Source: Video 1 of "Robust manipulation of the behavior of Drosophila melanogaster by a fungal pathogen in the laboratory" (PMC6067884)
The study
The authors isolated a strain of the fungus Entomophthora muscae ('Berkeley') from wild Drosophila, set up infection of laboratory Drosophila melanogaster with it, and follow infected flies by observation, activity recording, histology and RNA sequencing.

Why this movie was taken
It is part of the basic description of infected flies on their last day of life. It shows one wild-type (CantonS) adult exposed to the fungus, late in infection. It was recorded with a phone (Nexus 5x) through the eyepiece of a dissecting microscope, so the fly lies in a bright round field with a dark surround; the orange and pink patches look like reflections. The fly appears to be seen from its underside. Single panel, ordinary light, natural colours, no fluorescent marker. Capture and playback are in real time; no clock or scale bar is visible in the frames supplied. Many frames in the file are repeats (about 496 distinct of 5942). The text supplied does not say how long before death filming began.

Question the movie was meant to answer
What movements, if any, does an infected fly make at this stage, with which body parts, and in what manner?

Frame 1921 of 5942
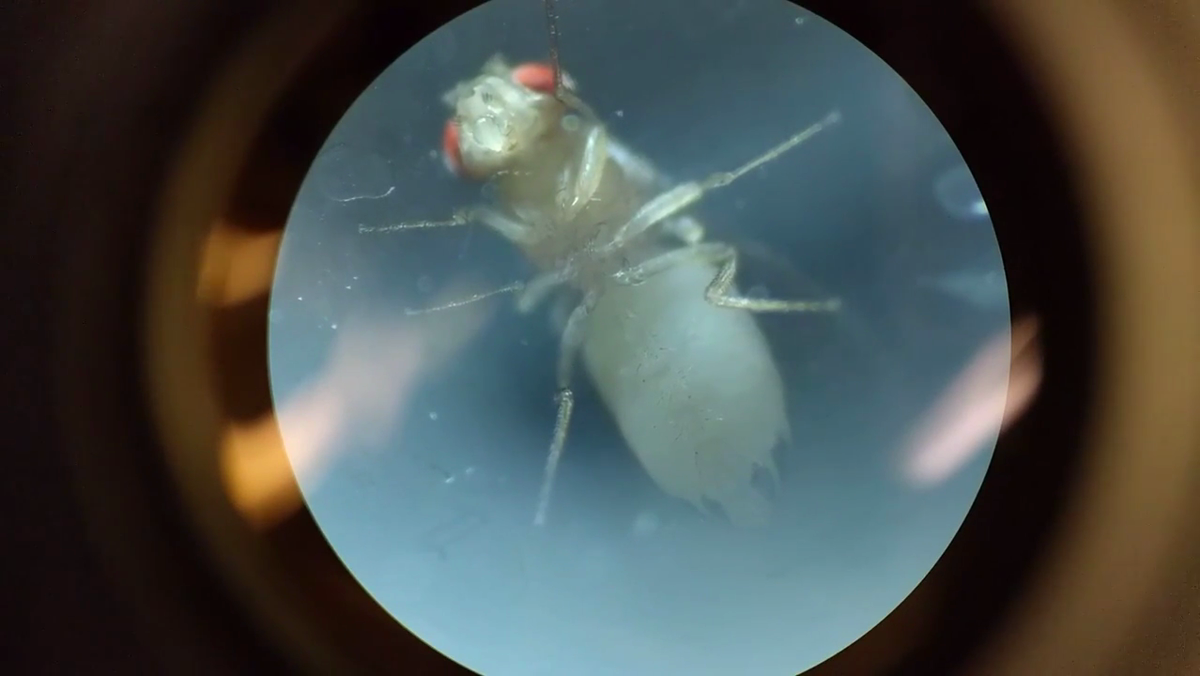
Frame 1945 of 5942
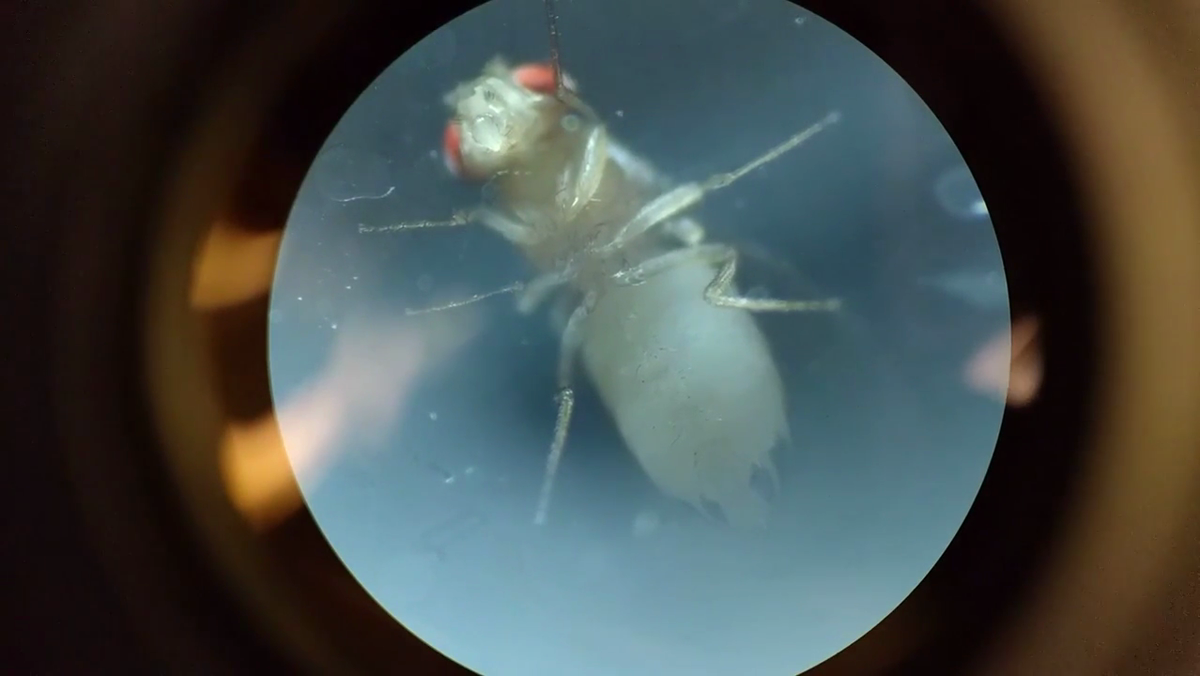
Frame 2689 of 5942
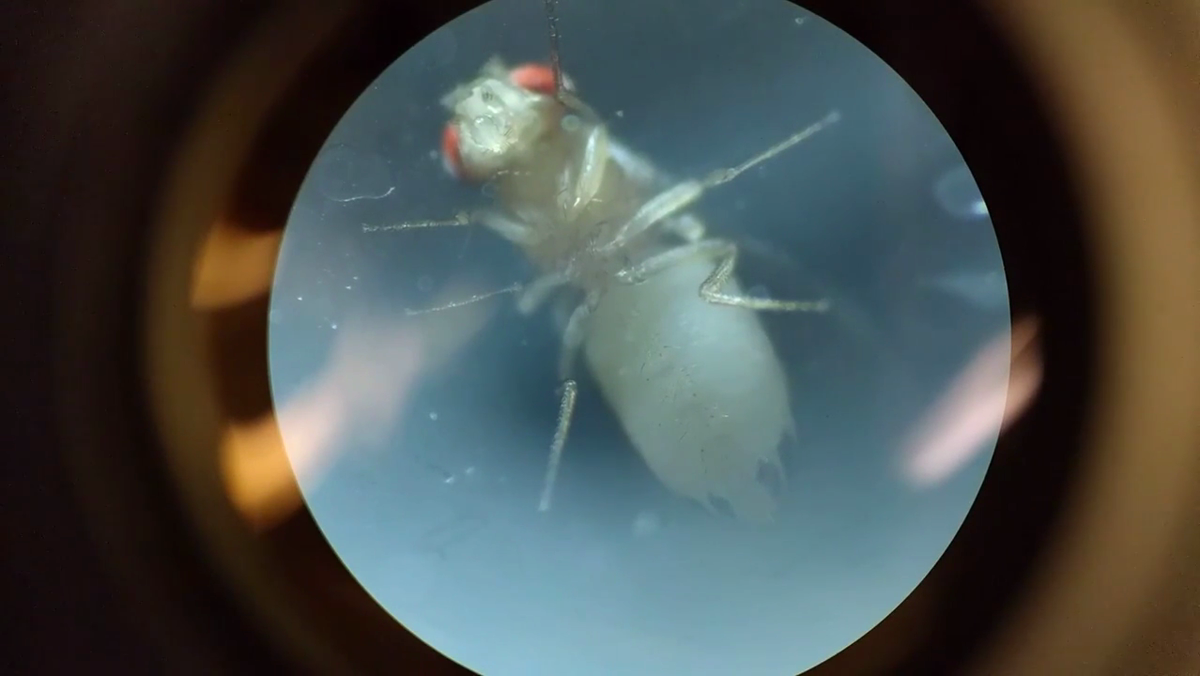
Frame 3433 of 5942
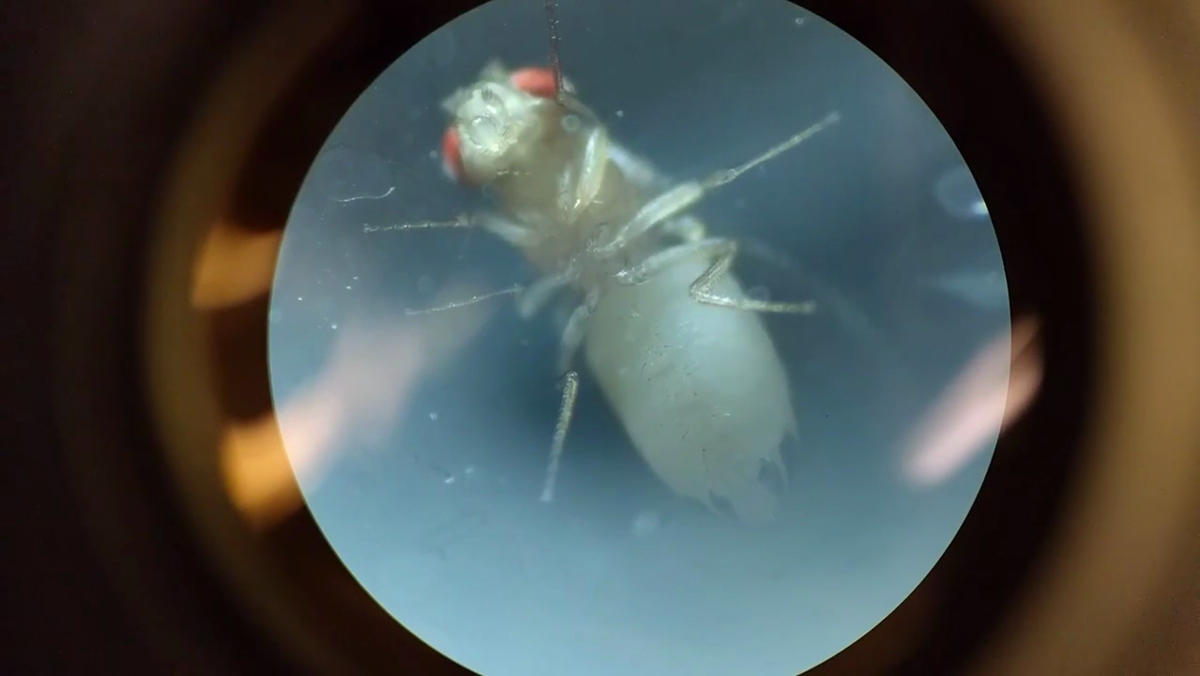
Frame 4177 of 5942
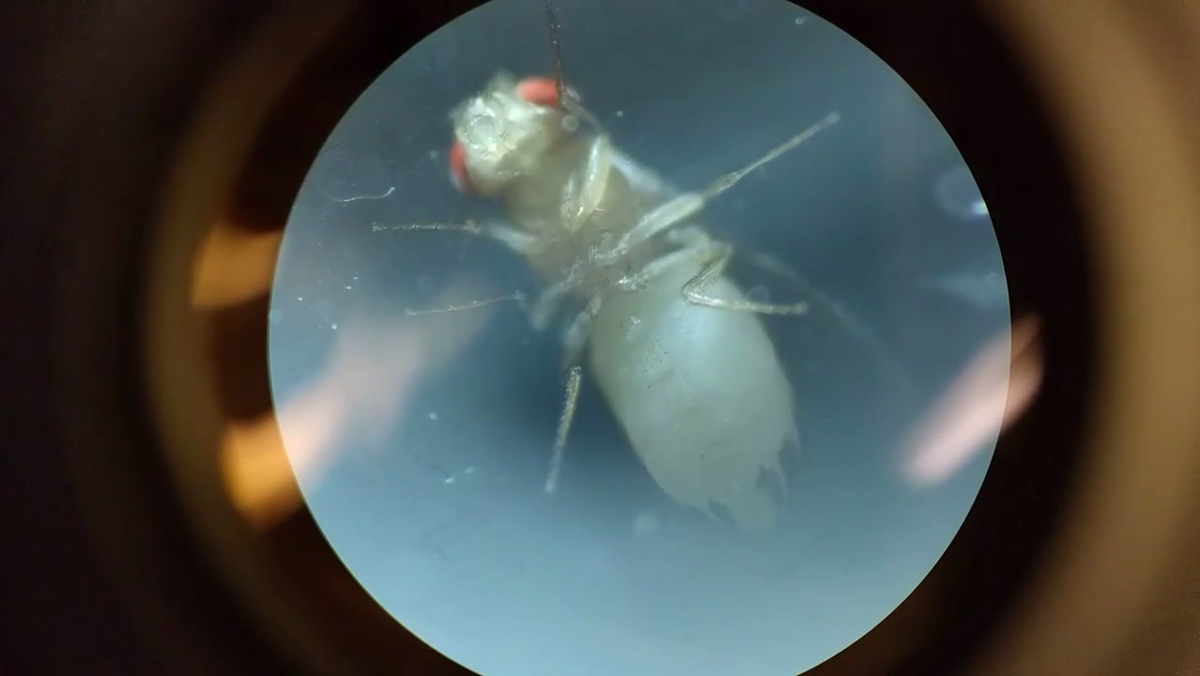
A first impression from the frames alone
Labellum stays at one place on the surface while the head moves rearward, forward and sideways around it. Seen: before about 1890 the labellum travels with the head, including during the slip at 1521-1621. Later the head shifts in several directions, and the labellum goes from mid-face to the front edge of the face and then to protruding beyond it, with little change in its own position. Known: sticky proboscis secretions fix flies in this infection. Inference: the tip is held, so the movie may capture the change from free to attached in a living fly. No secretion is seen, and head roll adds to the apparent offset.

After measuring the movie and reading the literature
Dying fly's mouth sticks while head moves
In one fly dying of a fungal infection, the tip of the extended mouthpart first moves about and then stays at nearly one spot on the surface while the head moves around it, which fits the gluing-in-place that the authors already describe.

What cannot be tested comes first. This is one fly seen from below, without side view, tug or look for residue, so what holds the mouthpart is inferred.

A fly in the last stage of Entomophthora infection extends its proboscis, touches the surface and is reported to become stuck by it. The first reader noticed that the soft pad at the tip, the labellum, stays in one place while the head moves, and guessed that the change from free to attached had been filmed.

The pixels bear out the movement. The surface is steady to about one pixel. Up to frame 1520 the labellum is restless, with 23 vertical excursions of at least 3 px, mostly made by the proboscis itself. In the slip at 1521-1621 it travels with the head: a rigid head model misses it by 1.4 px, a fixed one by 9.9 px. It touches down at about 1901-1921, partly returns at 2031-2041 and settles by about 2110. From then on the labellum stays within 6.9 x 3.8 px, while face bristles range over 33 x 25 px and the eye over about 44 x 53 px. Now the fixed model fits better than the rigid head model (2.5 against 5.3 px, then 2.7 against 10.4 px). A check that does not follow the tracker agrees: a patch at the fixed spot holds within 2 px in 132 of 132 and then 72 of 87 comparisons, against 19 of 87 for a patch on the eye.

Some results limit this. After 4400 the labellum gives slightly with the head (x slopes 0.06 and 0.12), and it drifts about 5 px between 2000 and 4000. A wide template search was inconclusive. Roll after 4900 could not be modelled. Some feet also stay put, so holding still does not by itself mean glue. Of two other movies, Video 2 shows a fixed tip by measurement and Video 3 only by eye; neither shows the change.

The finding is ordinary here. The source paper says that flies move their legs as if to escape after contact, but that material from the proboscis anchors it, and Fig. 2E labels such a proboscis as adhered. Later papers repeat it.

What is left is small: the course of attachment in one fly, and a labellum that looks broader after contact although the authors cite this video beside the remark that labella do not spread. Changing view could explain that widening.

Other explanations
1. Voluntary pressing, as in feeding, without glue (0.2). For: labellum rounds and flattens at contact; some feet also stay put without glue being needed. Against: lasts about 3830 file frames through upper-eye steps of 7-8 px per 10 frames. Not excluded by the pixels.
2. Head roll as the full cause (0.03). For: roll is real, the upper eye grows and the other disappears, and roll after 4900 is not modelled. Against: labellum is fixed in the lab frame, where roll correction is not needed; the rigid head model fits worse at 2111-4900.
3. Tracker held by a surface drop or mark (0.02). For: wide-search template was inconclusive. Against: lobe rim and bristles are seen in place in raw crops; the patch check without chaining agrees.
4. Camera movement or repeated frames (under 0.02). Against: surface spot still within about 1 px while the head moves.

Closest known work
Nearest: PMC6067884 (source; opened). Same movie, same anchoring in words; differs in giving no track or onset.
PMC8588673 (opened, passages): extension shaky, labellum not opened, adheres on contact and fly effectively glued, nature of glue undecided; quotes an original account in which the fly sucks itself tight and only the legs twitch. Same phenomenon.
PMC10259475 (opened, passages): extended proboscis glues the fly by sticky secretions. Same phenomenon.
PMC5417710 (opened, passages): attachment by tarsal claws, often strengthened by fungus growing from the extended proboscis. Differs in stressing claws and growth.
PMC12262267 (opened, no matching passage).
Left as new: only the frame-by-frame course of attachment in one fly.

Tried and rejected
Wide-search unrefreshed template: inconclusive; replaced by short-interval patch matching at the fixed position, which passed. My earlier wording that 'earlier dabs did not hold' is narrowed to counted excursions, as contact is unseen. Labellar spreading as a firm finding: rejected. Video 3 as measured support: rejected. Seconds: not given, no frame rate in the decoded files. Measured attachment onset in the literature: none found in searches.

